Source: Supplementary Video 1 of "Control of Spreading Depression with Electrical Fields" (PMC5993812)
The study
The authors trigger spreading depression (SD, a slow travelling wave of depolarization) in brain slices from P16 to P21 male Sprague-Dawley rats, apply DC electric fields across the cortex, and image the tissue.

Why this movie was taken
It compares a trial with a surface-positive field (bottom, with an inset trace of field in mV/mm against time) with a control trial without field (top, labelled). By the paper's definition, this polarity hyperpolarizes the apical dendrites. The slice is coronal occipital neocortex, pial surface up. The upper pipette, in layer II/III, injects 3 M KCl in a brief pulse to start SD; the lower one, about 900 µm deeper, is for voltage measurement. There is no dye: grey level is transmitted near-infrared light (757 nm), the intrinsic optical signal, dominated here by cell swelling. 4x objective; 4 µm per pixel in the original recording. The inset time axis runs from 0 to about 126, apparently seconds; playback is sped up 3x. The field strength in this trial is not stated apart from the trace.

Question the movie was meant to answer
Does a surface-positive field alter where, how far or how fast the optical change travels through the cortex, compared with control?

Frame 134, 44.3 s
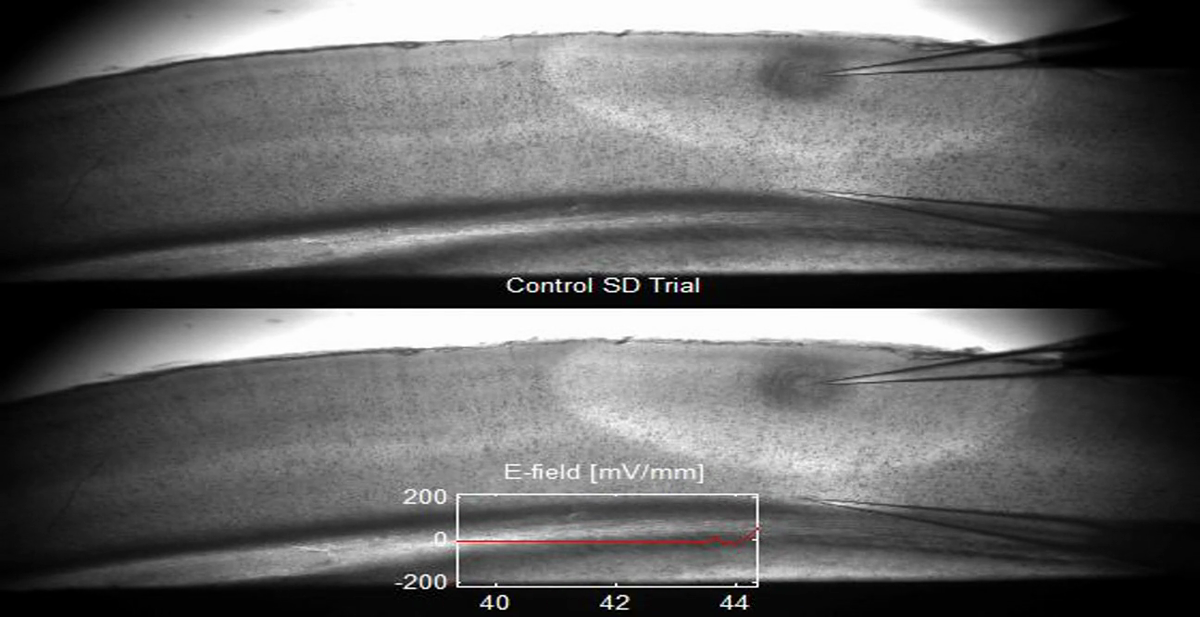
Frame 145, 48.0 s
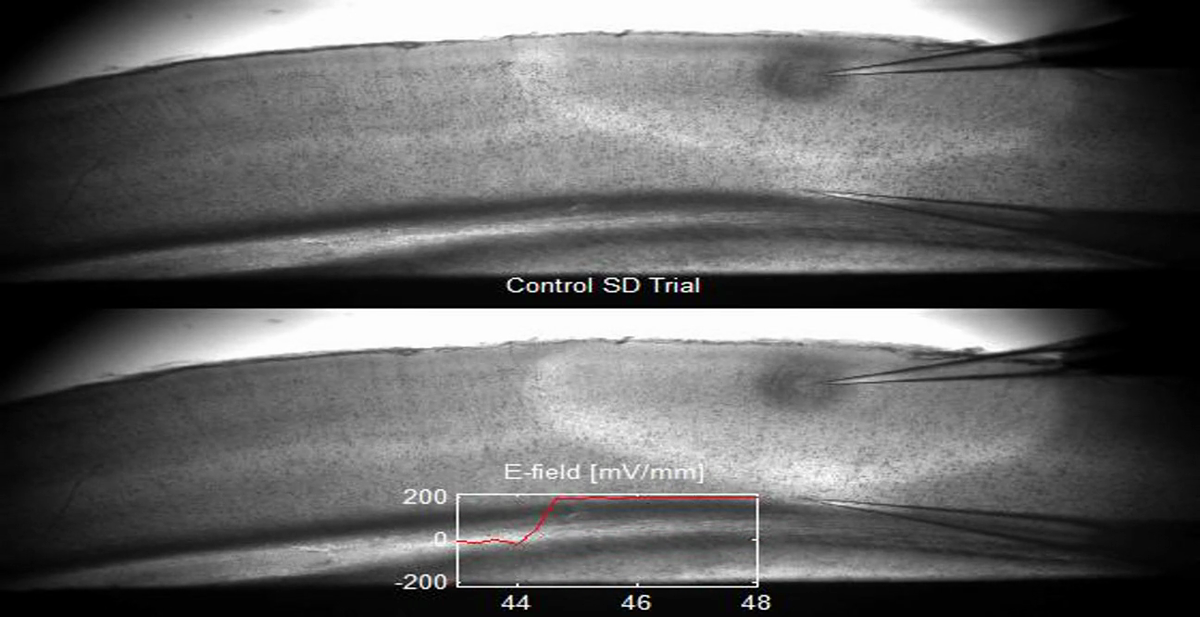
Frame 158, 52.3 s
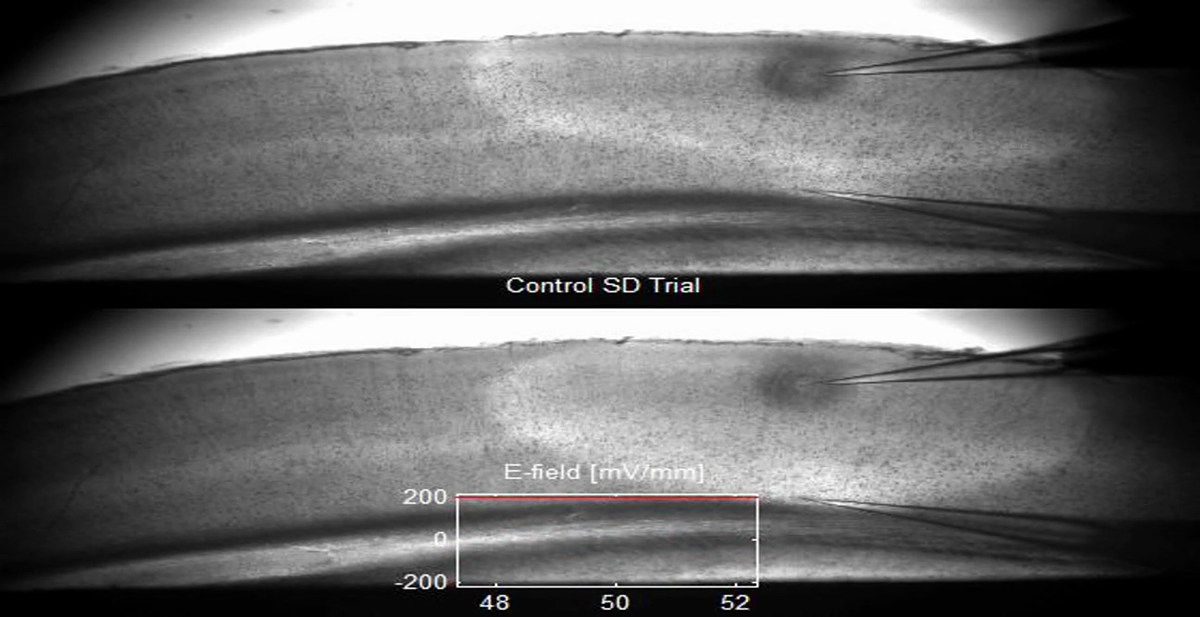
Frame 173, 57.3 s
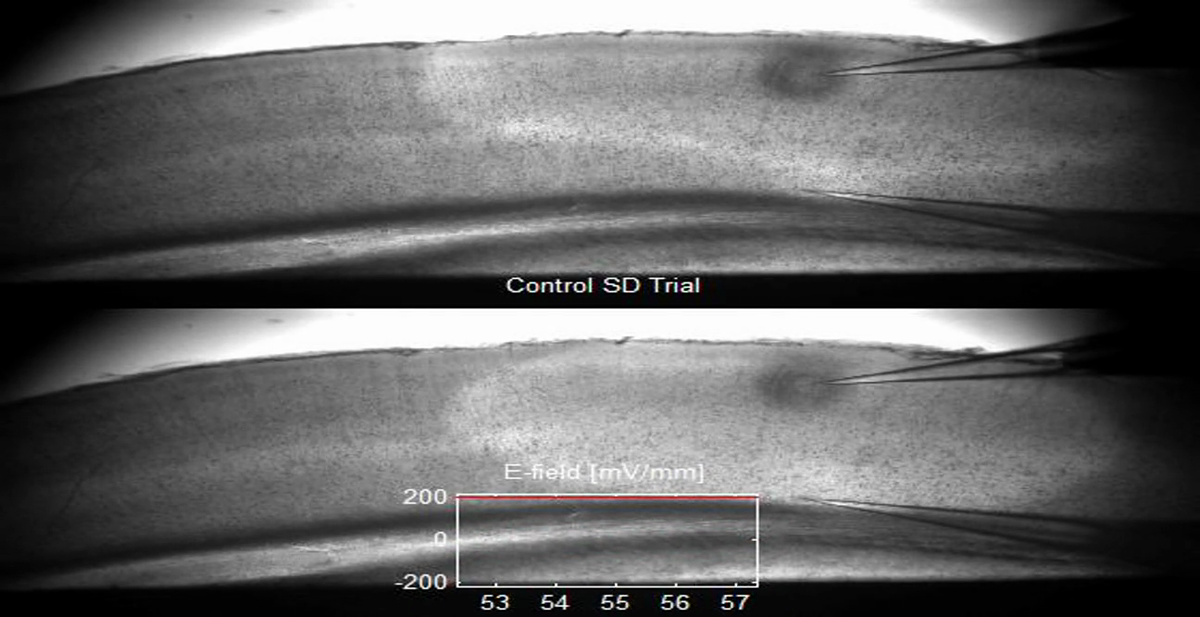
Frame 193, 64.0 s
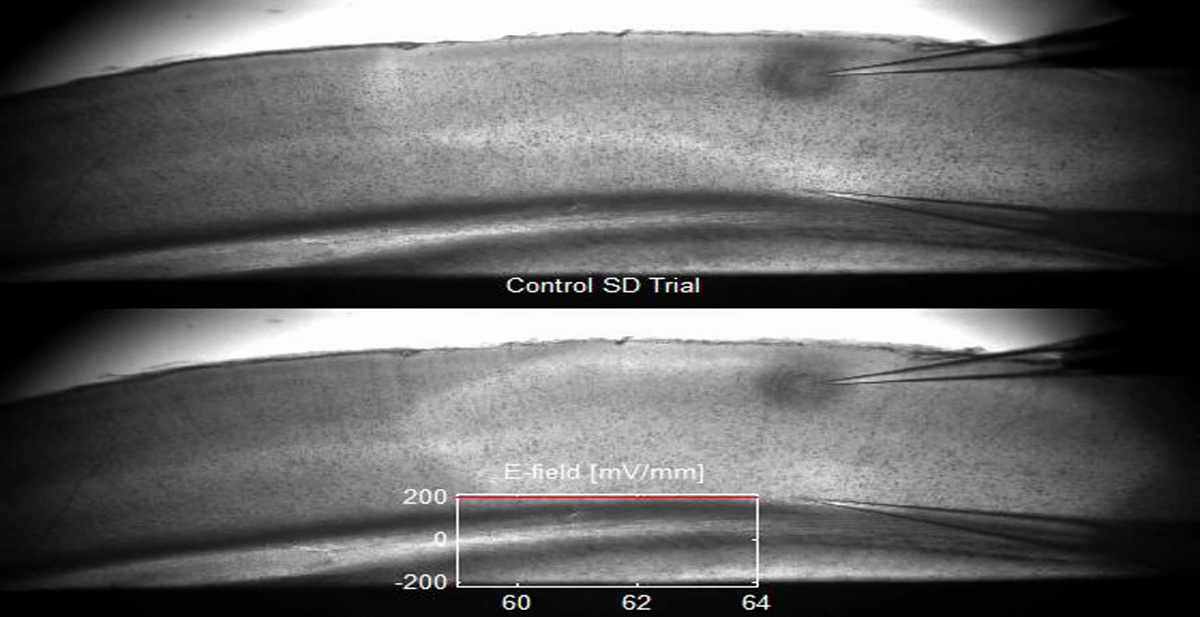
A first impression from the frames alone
A surface-positive field turns a superficially led wave into a deep-led wave under an oblique roof. Seen: until about 43 s the two fronts match in pace and lean, with layers I-III leading. After field onset the layer I edge slows and nearly stalls by 57 s. The lead passes to the middle and then the deepest layers, leaving an uninvaded subpial wedge on both flanks. Control keeps its superficial lead at about 3 mm/min. The pre-field match and the two-flank symmetry argue against a one-sided injury. Inference: hyperpolarized apical tufts lose NMDA-receptor current while deeper compartments carry the wave.

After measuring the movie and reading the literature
Surface-positive field pushes the depolarization wave deep
In one slice, switching on a surface-positive electric field during a spreading depression wave stopped the wave's upper part while its deeper part went on for up to about 45 seconds more, which is the effect the authors themselves report and show.

This is one field trial and one control in one slice. No second trial of this polarity, no recovery control and no recording inside the wedge are available, so cause within the movie rests on timing and on comparison.

Spreading depression here normally leads in the upper layers. I timed the front at twelve depths on both flanks. Before the field, left-flank speeds match control within 4%; the right superficial front was already 7-17% slower. The trace steps up at about 44.3 s. On the left the 76 um front stops at 48.7 s, the 306 um front at 59 s, the 535 um front at 68 s and the 994 um front at 91 s, while control crosses the same tissue. The leading depth moves from 344 to 918 um; in control it stays at 191-382 um. On the right, fronts at 229-459 um also stop where control continues, but layer I is hidden by the pipette shadow and the deep lead is confounded by the wave leaving the frame. The wedge is thus seen on 2 of 2 flanks, the full deep lead on 1 of 2. Left wedge tissue stays within 2% of baseline, against 15% in control, and does not fill after field-off.

The first reader's picture needs correcting. Layer I stops before 57 s. Control speed is nearer 2.4 than 3 mm/min. Deep layers do not overtake: at equal distance the 879 um front never precedes the 535 um front, and leads only once upper layers have stopped. Deep speeding is brief, mainly left-sided, and gone by x=540. The movie is squashed about 1.8-fold vertically, so the true left roof slope is 30-50 degrees.

The field is very probably the cause: the change is locked to onset, and in Video 2 the opposite polarity keeps superficial spread and restricts depth. Mechanism is untested. Apical hyperpolarization fits best; bulk K+ drift, about 6 um/s by my estimate, is slower than the 16-22 um/s stop line. Nothing tests NMDA receptors.

The main claim is not new. The abstract says a surface-positive field forces SD deeper and arrests it even after the field ends; Fig. 2a shows the dome, Fig. 2b the superficial gap, Fig. 3 dose and timing, and the supplement labels this video accordingly. The Discussion already offers dendritic hyperpolarization. Left over are two single-trial measurements: the near-constant descent of the stop line, recalling retracting wave ends in theory co-written by one of the authors, and a 4-5% brightening of uninvaded middle layers at field onset. The S1-S3 images could not be opened.

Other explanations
1. Electrophoretic removal of K+ from superficial layers (authors' second mechanism), about 20% as main cause. For: right direction. Against: my estimate of K+ drift at 200-216 mV/mm (tortuosity 1.6, textbook constants) is 5.9-6.3 um/s, 3-4 times slower than the stop line, and layer I responds in seconds. Local drift across a front could still matter.
2. Glial spatial buffering (authors' third), about 10%; not measurable here.
3. Residual refractoriness or slice state from the earlier SD (old injection mark at frame 1), about 7%. For: right flank slower before onset. Against: left flank matched, change locked to onset, 15 min recovery.
4. Uneven field under the electrodes, about 10% as contributor; one pipette pair senses the field.
5. Optical only (SD enters the wedge without swelling), about 5%. The paper shows K+ dye matching the optical front in its example, but nothing was recorded in this wedge.
6. Display, drift or focus artefact, under 2%. The squash changes the angle, not the roof.

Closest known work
Nearest: PMC5993812 (source, opened): same result, same movie, with polarity and dose tests. What is left as new is only layer-by-layer kinetics in one trial (descent of the stop line, onset brightening).
PMC2659426 Dahlem and Hadjikhani 2009 (passages opened): theory in which open wave ends retract at low susceptibility; shares the shrinking free end, but on the cortical surface and without a field.
PMC4350394 (passages opened): model-based neuromodulation of SD wave segments; no transcortical DC field in passages read.
PMC10676372 (passages opened): SD in rats often stops at some depth with upper layers invaded, the mirror image, no field.
PMC5736969 (passages opened): OGD depolarization led by layer 4, so a non-superficial lead exists without a field, in another model.

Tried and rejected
Repeated frames (none); drift or focus (at most 0.3 px); illumination change (control flat at onset). An automatic stop-line fit giving 14 um/s and 24 degrees was rejected because onset brightening made false arrivals at 306-459 um; contiguous tracking replaced it. My first reading that both flanks show the full lead shift and clear deep speeding was withdrawn after comparing the two trials over the same tissue: right-hand deep lead is confounded by frame exit, and deep speeding is mainly on the left. The time-window value 4.05 v 1.90 mm/min overstated it because control was locally slow there. Simple K+ drift as sole cause is disfavoured, not excluded.

